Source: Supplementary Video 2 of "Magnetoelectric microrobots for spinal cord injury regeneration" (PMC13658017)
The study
The authors make "NPCbots" by incubating human iPSC-derived neural progenitor cells (NPCs), held in a microfluidic chip, with magnetoelectric nanoparticles (cobalt ferrite core, barium titanate shell) that attach to the cell surface. The nanoparticles are meant to allow both magnetic steering and wireless stimulation of the cells. The NPCbots are tested in culture and in zebrafish and mouse spinal cord injury.

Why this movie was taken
It is part of the in vitro tests of magnetic actuation, before work in zebrafish larvae. One NPCbot is filmed by optical (transmitted-light) microscopy in phosphate-buffered saline (PBS) in a glass Petri dish. The text gives a rotating magnetic field of 10 mT at 1 Hz, from a five-degrees-of-freedom magnetic manipulation system. There is no fluorescent label; contrast is from transmitted light only. Single panel with black side borders; scale bar 10 µm. The other specks and blurred spots in the field are not identified by the paper. No clock is printed, and the frame interval and playback speed are not stated.

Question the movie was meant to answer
How does a single NPCbot behave in fluid when an external magnetic field is applied?

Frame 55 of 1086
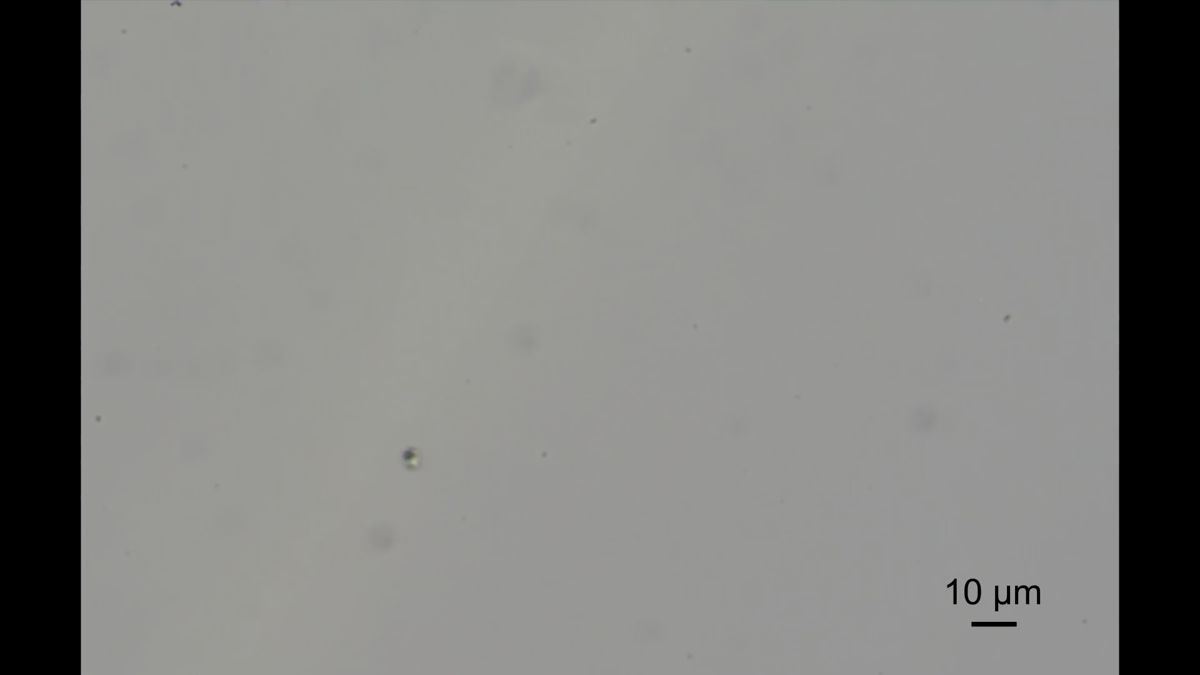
The NPCbot is a hybrid of a living human neural progenitor and the magnetoelectric nanoparticles bound to its surface. The progenitor supplies the regenerative potential, as it can divide and mature into neural cell types, while the cobalt ferrite cores give it a magnetic handle. Their strain can also polarize the barium titanate shells, the basis for wireless stimulation, but this test addresses movement only.

The progenitor has no swimming machinery, and crawling would need adhesion and be far slower. A rotating field should instead twist the particles, and the cell with them if they are firmly attached. In open fluid that torque mainly spins a round body; near glass, drag is uneven and spin can become rolling. A field gradient could also pull the cell, and flow could carry it, so the question is whether it turns as well as travels.

For now the presumed NPCbot is a single compact, rounded body without visible processes, as expected of a progenitor in suspension. It spans only about 5 µm by the scale bar, small for such a cell. Its dark side, opposite a bright one, may be a nanoparticle patch, though refraction could produce the same asymmetry; if it is fixed to the cell, it will report rotation. One frame cannot show whether the cell is moving, or whether it is viable.

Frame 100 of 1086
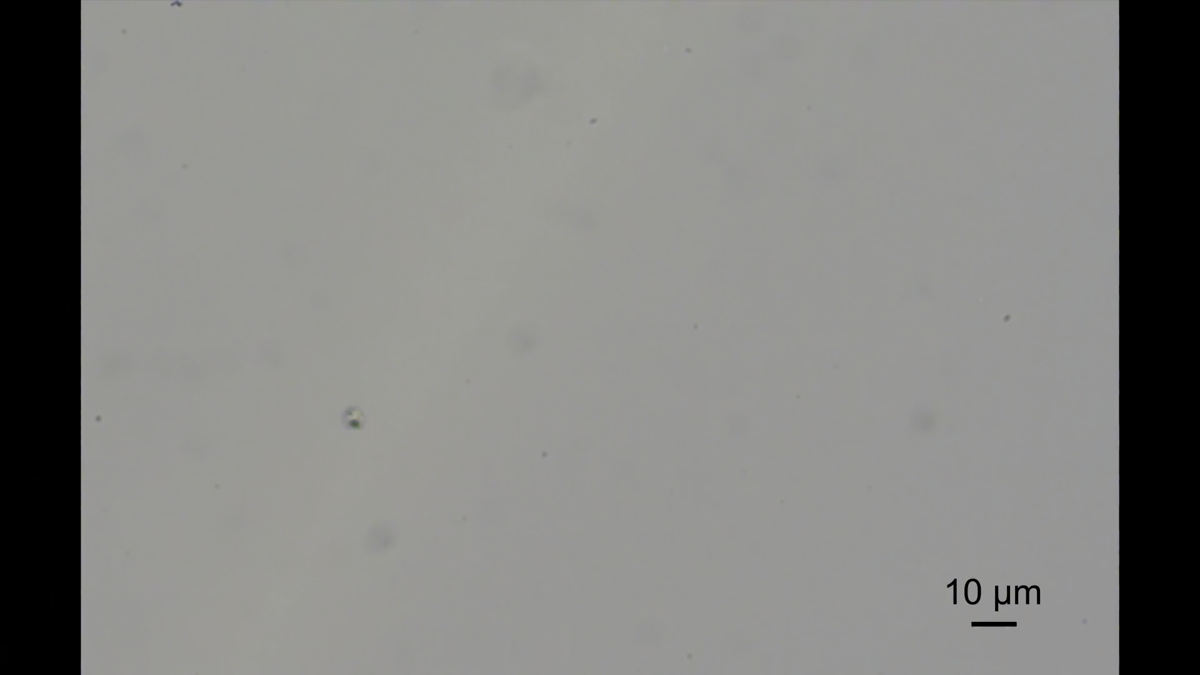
The NPCbot is now being driven and steered, and its body changes orientation as it travels. It covers about 13 µm in one nearly straight run, turns through a right angle within a few frames, and moves about 10 µm along the new heading, more slowly per frame (0.43 against 0.6 µm). The sharp corner is probably the operator reorienting the field's rotation axis; at this scale viscosity erases inertia, so the cell can change course without coasting. Background flow is unlikely to turn so abruptly, although the stationary specks cannot exclude it because they may be stuck to glass.

The dark patch swings from one side of the cell to the opposite side and back, and the same view returns every six frames on both legs. Fixed-direction refraction cannot do that. It probably marks a surface-bound particle cluster or other cell-fixed feature, consistent with torque rolling the cell near the glass at a turn rate that did not change with the slower pace. Faster turns could alias to six frames, and an added gradient pull is not excluded. The cell stays rounded, with no sign of crawling.

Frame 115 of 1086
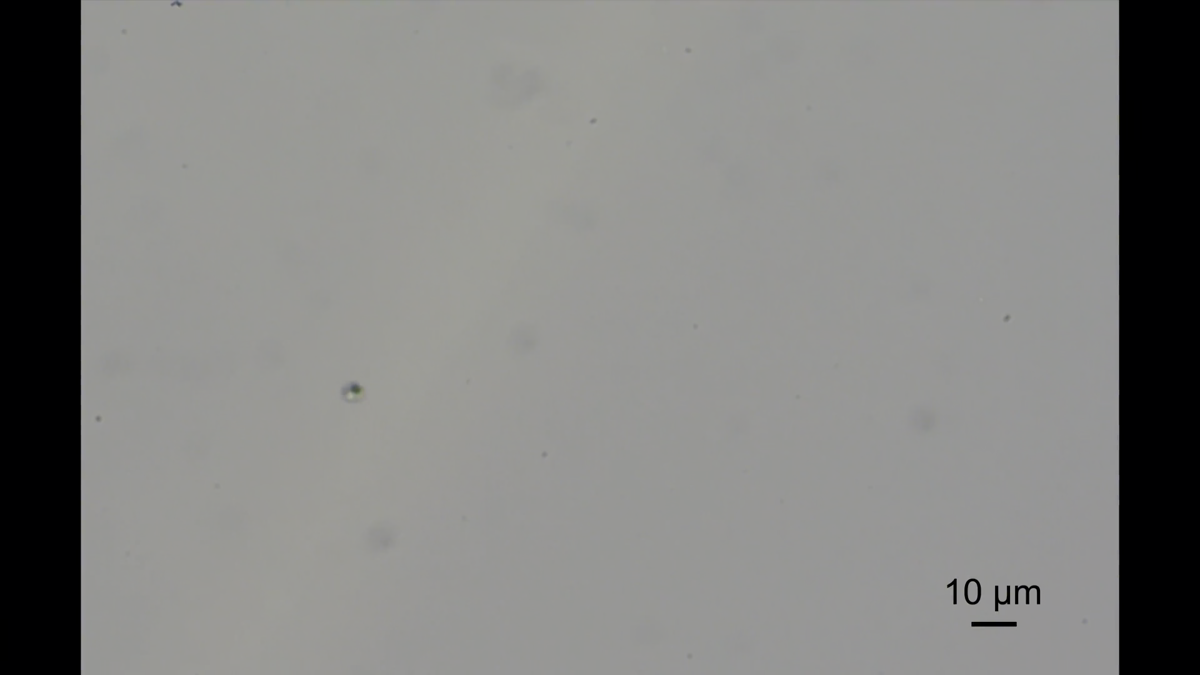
The NPCbot is now probably rolling with slip, turning end over end while it keeps a steady heading. It advances about 6 µm, and the dark patch swings repeatedly between its leading and trailing sides, with little sideways excursion. That points to a spin axis across the direction of travel, as rolling requires, rather than a top-like spin. The regular return also strengthens the case that the patch is fixed to the cell, probably a nanoparticle cluster.

The patch returns to the trailing side about every 6 to 7 frames, barring faster turns missed between samples, so the cell gains roughly 2.5 µm per turn. A 5 µm sphere rolling without slip would gain nearly 16 µm. A thin fluid layer probably separates cell from glass, so much of the spin goes into shearing PBS. If each turn follows one 1 Hz field cycle, speed is near 2.5 µm/s, but without a clock that synchrony is untested. A gradient contribution remains possible.

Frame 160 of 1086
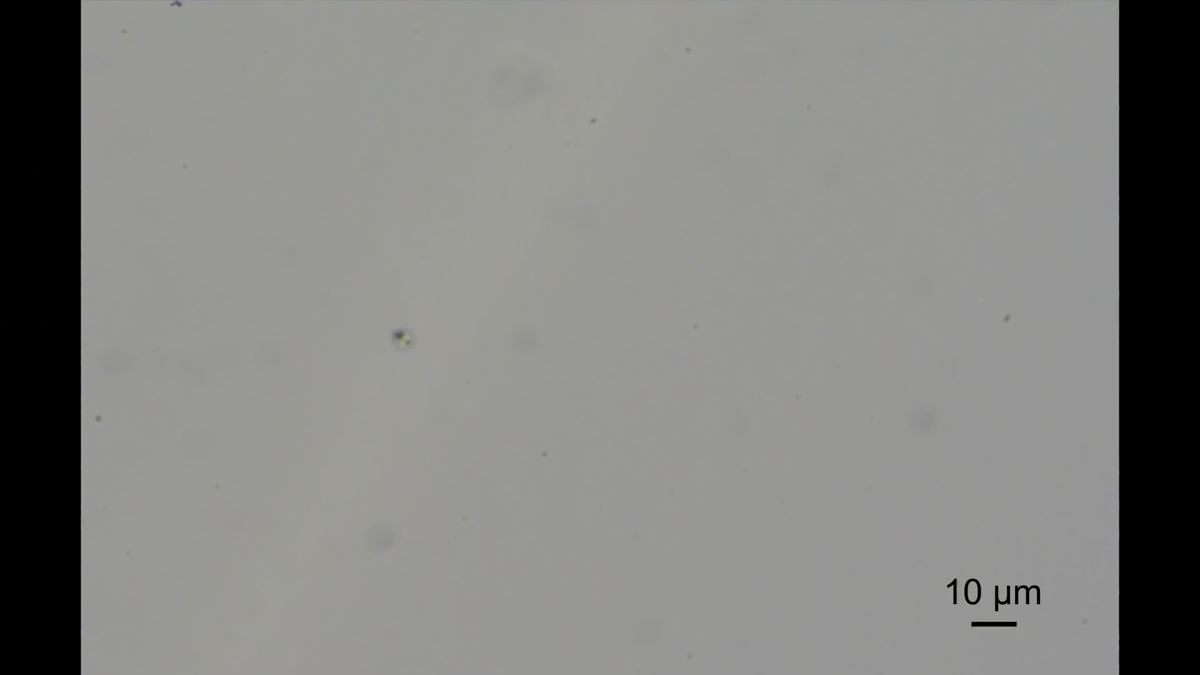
The NPCbot makes a second sharp turn, again without coasting, so its heading appears to be set by the drive rather than by momentum. It continues about 11 µm along the old course, then changes direction by roughly 90 degrees within a few frames. It creeps at about 0.4 µm per frame for some 14 frames, then steps up to about 0.65. Since a cell this small has negligible inertia, that pickup probably reflects a changing wall gap, less slip, a change of drive, or magnetic realignment to the new field axis.

The cell's appearance still repeats about every six frames in both the slow and the faster stretch, so the turn rate seems unchanged while the gain per turn rises from about 2.3 to 4 µm. Advance per turn is therefore not a fixed stride.

After the corner, the dark patch stays on one flank. It hugs that edge while the cell creeps, then sits farther in and swings between the trailing and leading sides as the cell speeds up. That fits a roll axis turned with the heading, with the patch first near one pole and then carried away from it as the body realigns. A gradient pull is not excluded. The cell remains rounded and the patch appears to stay attached.

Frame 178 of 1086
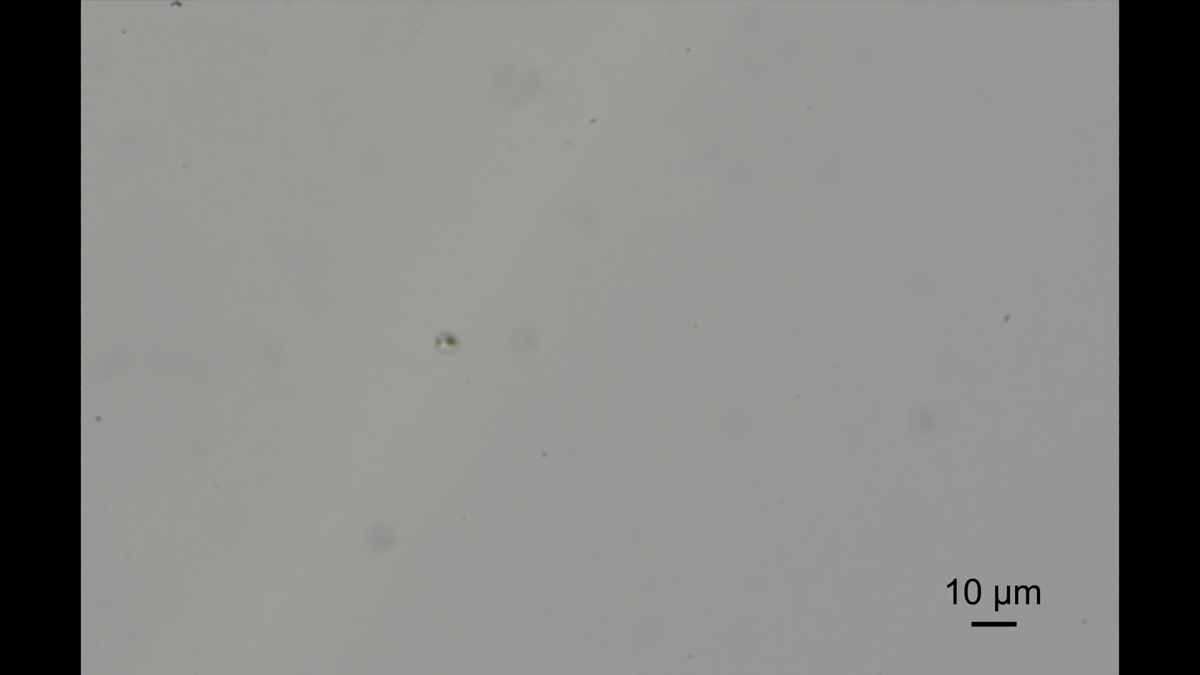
The NPCbot is now rolling steadily along its new heading, advancing about 11 µm on an almost straight course. The dark patch swings between its trailing and leading sides, staying mostly toward one flank, which supports a roll axis that turned with the heading and a patch seated off the cell's equator. A smaller dark spot comes and goes with it, opposite the main patch when that is on the trailing side, as a second cell-fixed feature would.

The appearance repeats every six frames, so about three turns pass here. The cell gains close to 4 µm per turn, about a quarter of its no-slip circumference, so most of the spin still goes into slip; faster turns could alias to this pattern.

Each six-frame stretch gains much the same distance, 3.4 to 4.2 µm, so there is no surging from turn to turn. The pickup after the corner has lasted, which points to a settled new condition, such as a realigned body or a smaller wall gap, rather than a passing burst.

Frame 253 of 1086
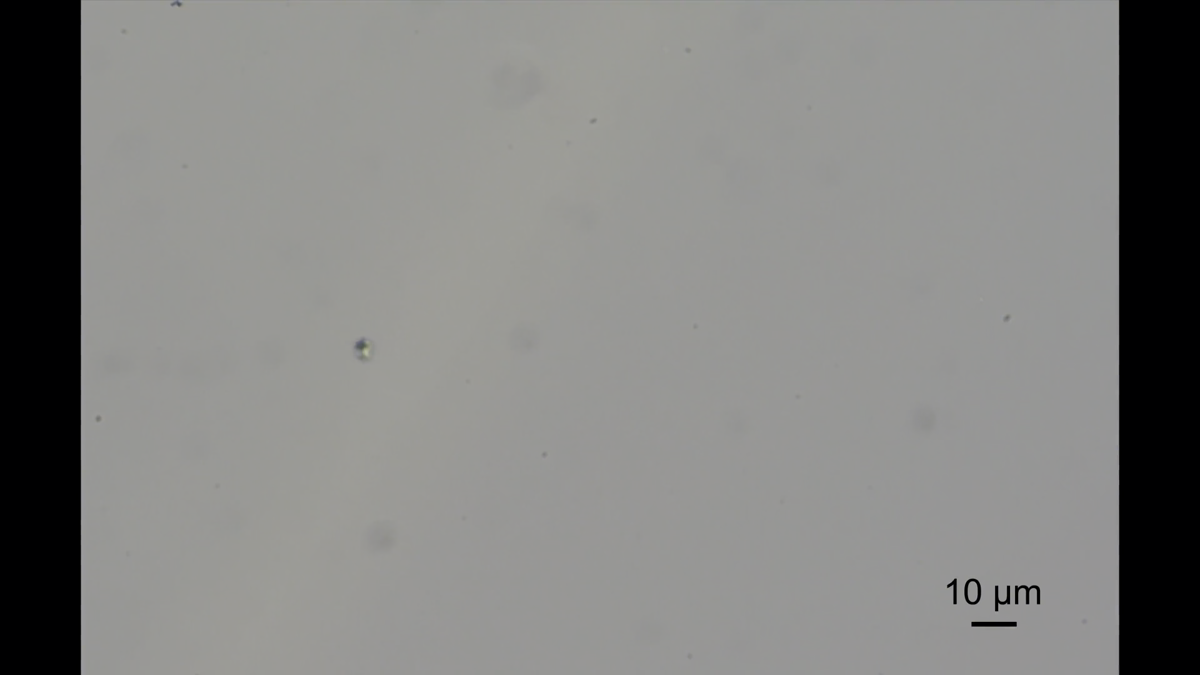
The NPCbot now reverses: it carries on for about 11 µm along the old heading, then backs up along almost the same line for roughly 30 µm. The turnaround takes no more than about four frames. The likeliest cause is the operator reversing the field's sense of rotation, which would turn rolling backward with no need for the cell to pivot. A sustained, straight return argues against a rebound from an obstacle, but reversed flow or gradient pull remains possible.

The cell keeps rolling on the return: the dark patch cycles with the same six-frame repeat as on the outbound leg, while the pace falls from about 0.65 to 0.5 µm per frame. The gain per turn therefore drops from about 4 to 3 µm, so the slower return reflects more slip rather than slower spin, or an added push that helps one direction and hinders the other.

The patch stays mainly on the same flank through the reversal, as expected if the roll axis keeps its line and only its sense flips.

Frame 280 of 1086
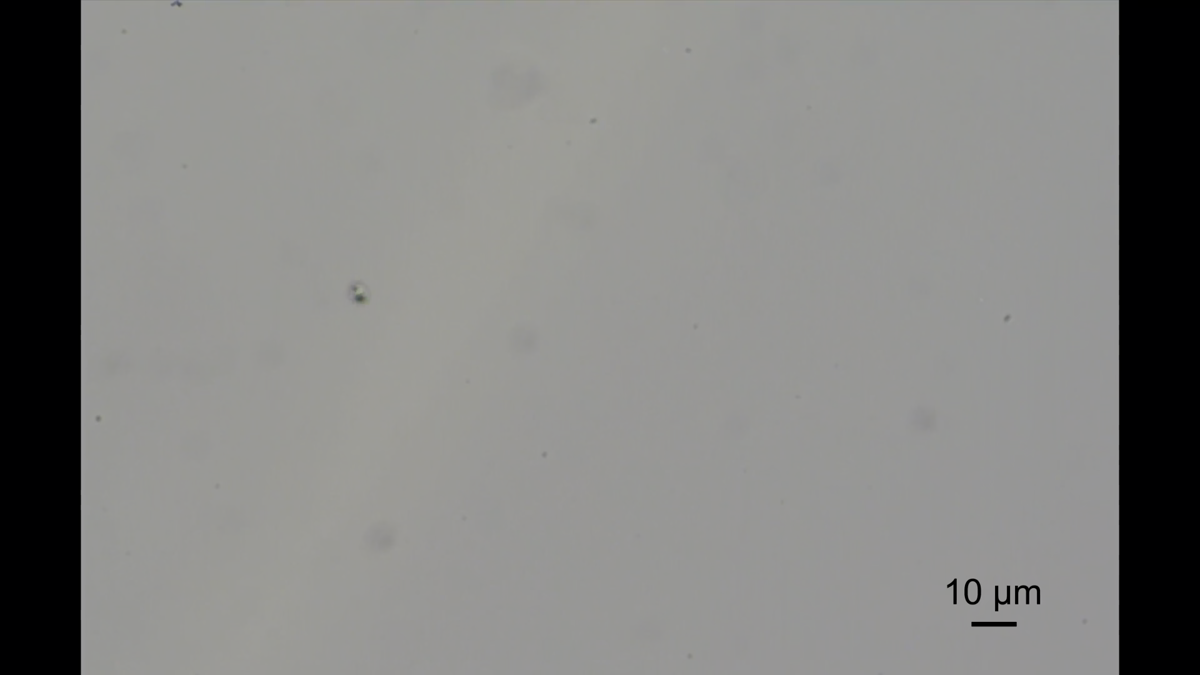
The NPCbot turns again, ending the reversed run with a right-angle corner and continuing almost straight for about 12 µm. It moves at roughly 0.5 µm per frame both before and after the turn, so the new heading did not require the slow creep seen at the second corner. This favors a clean reorientation of the drive axis, with the cell following almost at once, although flow or gradient pull cannot be excluded.

The cell rolls throughout. Within a few frames of the corner the dark patch leaves its flank and begins swinging between the leading and trailing halves, now across the new course. That fits a roll axis reset with the heading, with slip.

Views six frames apart match here as before, for a gain of about 3 µm per turn, much the same as on the leg just ended. A second, smaller dark spot, possibly another particle cluster, returns at the same phase of each turn, which strengthens the case that both are fixed to one rotating body.

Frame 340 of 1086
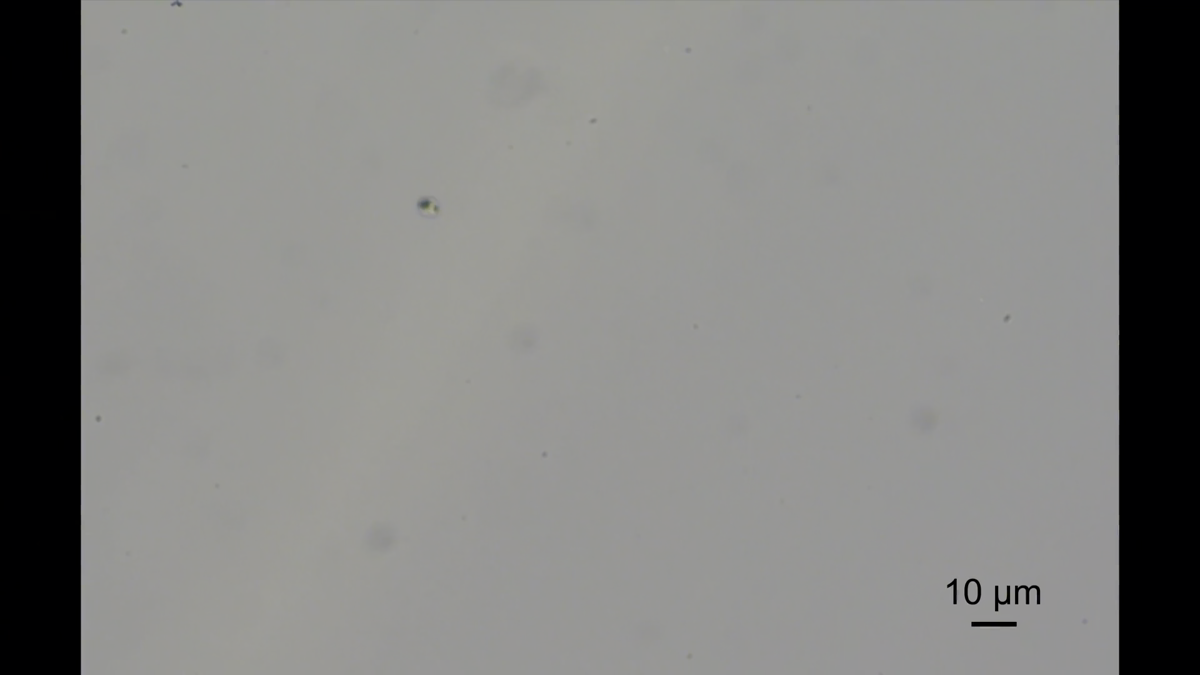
The NPCbot takes another steering command, holding its course for about 18 µm and then turning through nearly a right angle to travel a further 13 µm. It averages about 0.5 µm per frame before the corner and slightly more after it, with no stall. That again fits a drive axis reset from outside, with viscosity damping any momentum almost instantly.

Before the turn the main dark patch swings between the leading and trailing halves, and the smaller spot appears at one fixed phase of each swing. At the corner both change their line of motion together within about one turn, and then cycle along the new course with the main patch kept toward one flank. This is what two particle clusters fixed to one turning cell would show, though they could be other surface features.

The six-frame repeat continues on both legs, so matching views are complete turns rather than a cell sliding under flow or a gradient pull. Such forces could still add to the travel.

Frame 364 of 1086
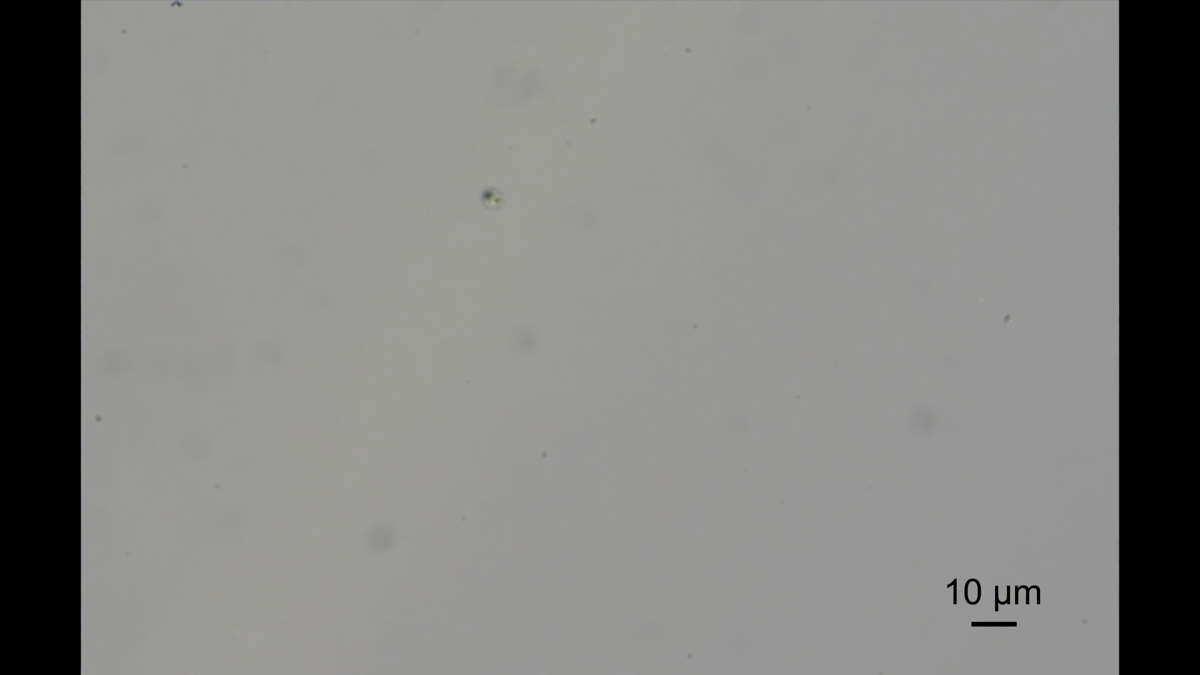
The NPCbot is rolling with slip along a steady course, and this leg shows it cleanly. It advances about 14 µm at a nearly constant 0.6 µm per frame, while the main dark patch cycles through the trailing side, the leading side and the middle, always near one flank, with the smaller spot returning at the same phase. Both are probably particle clusters held on the cell surface, the main one off the equator of a roll axis lying across the course.

The cycle takes six frames and runs through about four times. One turn then gains about 3.5 µm, a little over a fifth of the no-slip distance, although faster turns, including ones in the opposite apparent sense, would give the same views. If six frames is one 1 Hz field cycle, speed is about 3.5 µm/s.

The gain per turn is even, as expected when the drive and the gap to the glass hold steady.

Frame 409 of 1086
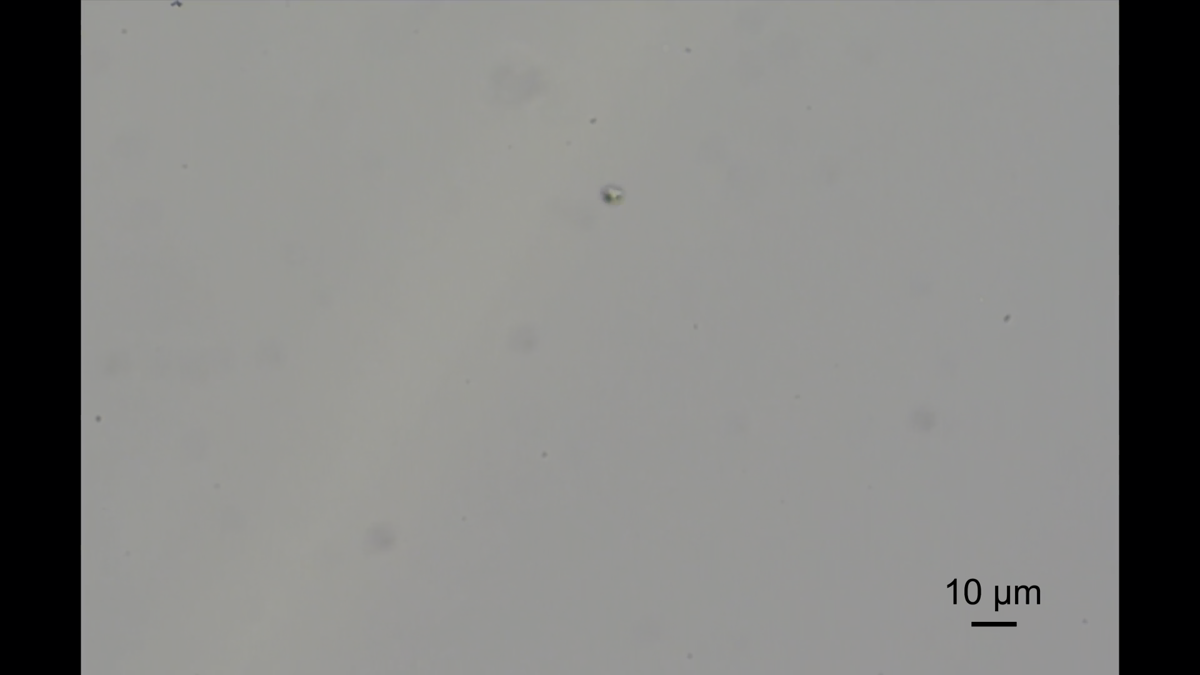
The NPCbot keeps rolling on the same heading and covers nearly 27 µm at about 0.6 µm per frame on average, then takes another steering command. The drive is probably held steady until the very end, when forward travel stops and the cell starts off crosswise by about 1 µm.

The main dark patch cycles between the trailing and leading halves with the same six-frame repeat, about seven turns in all, so the cell is rolling rather than only being dragged by flow or a gradient. The course slants toward one flank by about 2.4 µm, so the roll axis may lie slightly oblique to it.

As forward travel ends, the patch swings from its usual side of the cell to the opposite one within a couple of frames. Together with the change of heading this looks like the body being turned onto a new roll axis, rather than wobble from an uneven particle load. The cell stays rounded, with the patch apparently still attached.

